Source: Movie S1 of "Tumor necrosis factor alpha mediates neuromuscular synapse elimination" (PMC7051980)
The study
The authors ask whether TNFα made by muscle cells takes part in the removal of surplus nerve endings after birth, and whether muscle activity affects its release. They use mice, cultured muscle cells and motoneuron-muscle cocultures.

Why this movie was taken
It belongs to the test of the optogenetic method. C2C12 myotubes (mouse muscle cell line) carry ChR2-mCherry, a blue-light-gated cation channel with a red fluorescent tag, and GCaMP6f, a calcium sensor. They were stimulated with a laser of about 470 nm (2 Hz, 5 ms pulses, 10 pulses, 60 s interval). This file should show only the mCherry channel (543 nm excitation, 570-620 nm emission); calcium is in a separate movie. Live confocal microscopy, single panel. The colours appear to be a pseudo-colour intensity scale (Rainbow RGB in the methods; probably blue low, green higher), not separate markers. The methods state one picture per second; no clock or scale bar is visible in the frames supplied, and the stimulation time is not marked in them.

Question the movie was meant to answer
How does the ChR2-mCherry signal in the myotubes behave over time when blue light is applied?

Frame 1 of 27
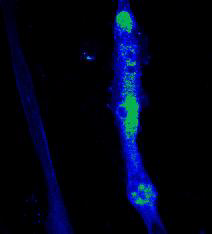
These C2C12 myotubes are long, multinucleated muscle cells formed by fusion of myoblasts, engineered to be excited by light instead of by a nerve. When ChR2 absorbs blue light it opens a cation channel; the inward current depolarises the membrane, and in a sufficiently mature myotube this can trigger calcium entry and release from the sarcoplasmic reticulum, perhaps followed by contraction. GCaMP6f reports that calcium rise. The mCherry tag reports where and how much ChR2 is present, not whether the channel is open, so a steady signal is expected unless the cell moves, the tag bleaches or GCaMP light leaks in.

At this starting point, one myotube carries much more signal than its slender neighbour, consistent with unequal expression of the construct. Within the stronger cell the signal is uneven: dense patches and a mottled cluster in a swollen segment stand out from a weaker level along the rest of the cell. If this is mCherry, these are probably ChR2 held in perinuclear ER and Golgi or in aggregates, rather than channel at the surface. The small dim round area beside the central patch could be a nucleus or a vacuole. A single frame cannot show whether stimulation has begun, so this is a baseline only for comparison.

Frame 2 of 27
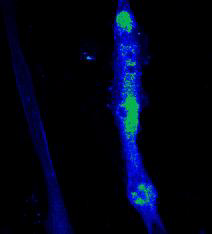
The myotubes hold still over this interval, with no shortening or sideways shift of either cell, so nothing here points to a contraction. The ChR2-mCherry stores also keep their places: the two dense patches, the dim round area beside the central one and the cluster in the swollen segment are all where they were.

Both cells dim slightly. The strong myotube loses about 2% of its signal overall, most visibly at the margins of its stores, where the stepped intensity scale exaggerates a small drop, and the base of the slender neighbour loses about 4%. In about a second, if the stated frame rate applies, a myotube could hardly degrade or export enough membrane protein to cause this. Slight mCherry bleaching by the imaging light, or detector noise, is more likely. One interval cannot separate a trend from flicker, and channel opening itself would not be expected to dim the tag.

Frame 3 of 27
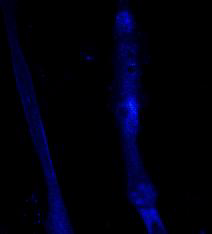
The blue light most likely reaches the strongly expressing myotube in the gap before this frame, and it destroys the fluorescence of most of its mCherry tag. The cell loses about three-quarters of its signal in one step, yet its outline does not shorten or shift, and the stores fade in place rather than dispersing. Degradation or export could not empty them so fast, and channel opening should not dim mCherry.

The loss has a boundary that is not anatomical. It stops along a straight line across the far tail of the same cell, where the signal is fully kept, and it spares the slender neighbour, while a speck outside the cells within the same area dims as well. A general change in excitation, detection or focus would have hit the tail and neighbour too. A light-treated rectangle explains the pattern: in a companion movie of another ChR2-mCherry myotube, the tag also drops in one frame inside a straight-edged area and survives at both ends of the cell. GCaMP light leaking in cannot explain a fall, because in the calcium movie of this same field the sensor signal rises at the matching frame.

So the spared tail and neighbour serve as an unlit comparison. Bleaching is the best reading, though recovery over the coming frames would point instead to a reversible dark state.

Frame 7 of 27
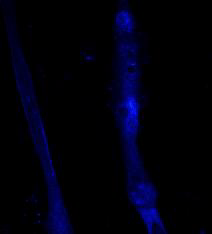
The lit part of the strong myotube settles at its lower level and holds it, while the parts that escaped the light begin a slow fade. Its ChR2-mCherry stores neither recover nor spread, the central patch stays strongest, and neither cell shortens or shifts. Over the same frames the slender neighbour loses around a tenth of its signal and the strong cell's unlit tail about 5%, which fits mild mCherry bleaching by the repeated imaging light.

Two processes therefore separate: one abrupt loss confined to the light-treated area, and a gradual one outside it. The abrupt loss stopped as soon as it had happened, as expected if brief blue light bleached the tag and was then switched off. Recovery from mCherry's known dark state takes about a millisecond (PMC13034455), so the lack of recovery over several frames favours permanent bleaching, though a longer-lived dark state is not excluded.

The lack of visible movement does not show that ChR2 was inactive: C2C12 myotubes in ordinary culture generally remain immature with few sarcomeres (PMC4650824), and images about one second apart could miss brief twitches.

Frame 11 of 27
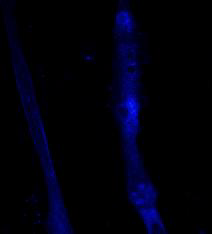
The lit segment of the strong myotube keeps its bleached ChR2-mCherry at the same level and in the same places, with no recovery and no visible contraction. The unlit slender neighbour and the strong cell's tail each lose roughly another tenth, in the same direction as before, so this is a steady fade under imaging rather than flicker. Sharper spots in the swollen segment come and go and do not show protein moving.

The lower level has now lasted about eight seconds at the stated frame rate, with no second step. A train of ten pulses at 2 Hz lasts about 4.5 seconds and should have produced a staircase if imaging had continued through it. The single earlier drop therefore suggests that imaging paused during stimulation, or that the first pulses did nearly all the bleaching.

The strong cell's end patch has a rim around a dimmer centre, which could be ChR2 in ER around a nucleus; without a nuclear stain, a vacuole remains possible.

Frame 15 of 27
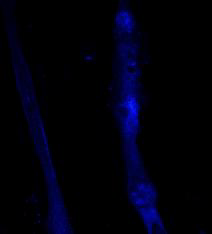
The myotubes make no visible movement over these frames. The bleached segment neither recovers nor fades beyond flicker, about twelve seconds after the drop at the stated frame rate, while the unlit neighbour and tail continue their slow loss.

This contrast is odd if the same mCherry is being imaged in both places, because ordinary imaging should bleach the remaining tag in the lit segment too. The signal left there may be a bleach-resistant fraction, a different emitter such as autofluorescence or a light-made product, or a pool topped up by unbleached ChR2 from out-of-focus membrane. Fresh synthesis is an unlikely supply, since making and maturing a membrane protein takes far longer than seconds.

The small dark hole in the strong cell's upper segment persists with its brighter edge. A stable volume that excludes ChR2 is probably a vacuole, as it spans only about a third of the cell's width and looks small for a nucleus, though without a nuclear stain this is a guess.

If 60 s separates trains, 27 one-second frames would include at most one complete train, so this movie could not test repeated responses.

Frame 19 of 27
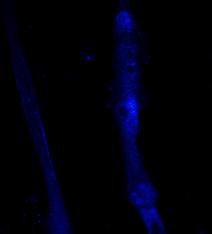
The myotubes remain mechanically quiet. The bleached segment keeps its ChR2-mCherry pattern with no recovery, further loss or spread, about sixteen seconds after the drop at the stated frame rate, while the unlit neighbour and tail each fade by about another tenth. The fine texture in the central patch changes from frame to frame without a direction, so it is not evidence of vesicle traffic.

The edge between the bleached segment and the brighter tail stays in place. ChR2 is a membrane protein, and if it diffused freely along the cell, unbleached channel would begin to fill in from the tail. No clear filling is seen, which suggests slow exchange over these seconds, although the tail's own fading would hide a small amount.

The dim round area beside the central patch also persists. It spans nearly half the cell's width and is poor in GCaMP6f too in the calcium movie of this field, so it is a real volume that excludes both proteins. A nucleus beside ER and Golgi would fit, but a vacuole would look the same without a nuclear stain.

The stable pattern shows that the channel is not moving, not whether it is opening.

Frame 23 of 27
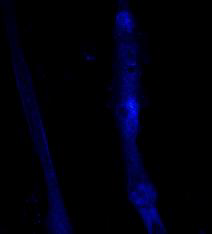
The myotubes stay at rest mechanically, and the bleached segment of the strong cell neither recovers, declines nor redistributes its ChR2-mCherry, about twenty seconds after the drop at the stated frame rate. The unlit neighbour and tail are still slowly losing signal. The central patch keeps its place while its fine grain changes without direction, and the small hole above it and the dim round area beside it persist.

Bleaching the tag need not silence the channel. ChR2 absorbs blue light with its own retinal, separate from the mCherry chromophore, so the dimmed segment may carry as much working channel as before and could still respond to light; the tag no longer reports how much is there.

If the dense stores are ChR2 held in ER, Golgi or aggregates, as I suspect, most of that channel would add nothing to the current across the surface membrane. The strongest signal therefore need not mark the most excitable part of the cell, and the dimmer neighbour might still respond if it were lit.

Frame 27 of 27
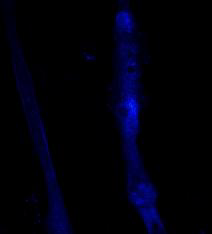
The myotubes end the movie without visible contraction. The lit segment of the strong cell keeps its bleached ChR2-mCherry at almost the same level, within about 4% of its value just after the drop, about twenty-four seconds earlier at the stated frame rate. Over the same period the unlit neighbour and the strong cell's tail have lost roughly a third to a half of their signal, so they have bleached gradually under imaging.

On the movie's question, blue light is followed by one sharp, lasting loss of tag signal confined to the lit area. This is best explained by mCherry bleaching, not by removal of ChR2, and nothing rises and decays like a train of calcium transients. The practical consequence is that mCherry brightness stops being a fair measure of ChR2 amount in the lit part of a cell, and it would be a poor reference for normalising the GCaMP6f signal there. The tag still cannot show that light opened the channel.

The small hole and the dim round area are real gaps that also exclude GCaMP6f in the calcium movie, but whether each is a nucleus or a vacuole remains a guess.

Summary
These C2C12 myotubes are fused muscle cells made excitable by light. ChR2 opens in blue light and passes cations that depolarise the membrane, which can raise calcium. The mCherry tag reports how much ChR2 is present and where, not whether it is open. Times assume one frame per second, though imaging may have paused during stimulation.

At first one myotube carries far more ChR2-mCherry than its slender neighbour, concentrated in two patches and a cluster in a swollen segment. From frame 1 to 2 both cells dim by only a few percent. By frame 3 most of the strong cell has lost about three-quarters of its signal in place, up to a straight edge across its tail; the tail beyond that edge and the neighbour lose almost nothing. From then to frame 27 the dimmed segment stays within about 4% of its new level, without recovery, spread or visible contraction. The spared tail and neighbour fade gradually by roughly a third to a half. Protein turnover is too slow for the sharp loss. Bleaching of mCherry inside a blue-lit rectangle explains it best, with slower bleaching by the imaging light outside.

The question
The movie answers it well, with help from its companions. The tag falls once, between frames 2 and 3, and only inside a straight-edged area, then holds through frames 7, 11, 19 and 27. Stimulation is unmarked here, but in the calcium movie of the same field GCaMP6f rises at the matching frame, so the light probably fell in that gap. A second ChR2-mCherry myotube shows the same one-frame loss inside a rectangle. The authors' legends call this photobleaching, and the spared tail and neighbour rule out a general change in focus, laser or detector. GCaMP leaking in cannot explain a fall, because that signal rose. Recovery from mCherry's known dark state takes about a millisecond (PMC13034455), so it does not explain a loss lasting 24 s; a longer-lived dark state is not excluded. Nothing here shows whether ChR2 opened, and there is no cell with mCherry alone.

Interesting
1. In the companion movie the GCaMP6f rise occupies the same part of the cell as the mCherry loss, ends near the same edge, includes the speck outside the cells, and barely decays in 25 frames. In other C2C12 myotubes, lighting a small area usually raised calcium through the whole cell (PMC5593883). Part of the rise could therefore be optical, such as a green product of bleached mCherry, or a green protein released from energy transfer to mCherry, as seen when mCherry beside a yellow donor is bleached (PMC1995760). Moderate confidence that this needs excluding; low confidence in either mechanism. Test with light on cells whose calcium release is blocked, on a ChR2-dead mutant, and on mCherry alone.

2. After the drop the lit segment hardly fades, while unlit mCherry keeps bleaching (frames 3 to 27); the second myotube does the same. The remaining signal may be bleach-resistant, a different emitter, or slowly topped up from elsewhere. The contrast is clear; the cause is not. Test with emission spectra before and after light, and with fixed cells, where topping up by moving protein should be largely stopped.

3. ChR2-mCherry is concentrated in fixed patches (clearest in frames 1 and 2), perhaps ER, Golgi or aggregates around nuclei. The patchiness is clear; its identity is a moderate-confidence guess. If the channel is internal, brightness would poorly predict excitability. Test with ER, Golgi and nuclear stains, surface labelling, and photocurrents compared with brightness.

4. Neither myotube visibly contracts. They may be immature or below threshold, or may twitch between frames. I am fairly sure no sustained shortening occurs, but unsure why. Test with fast transmitted-light imaging and marked pulses, then sarcomere staining of the same cells.

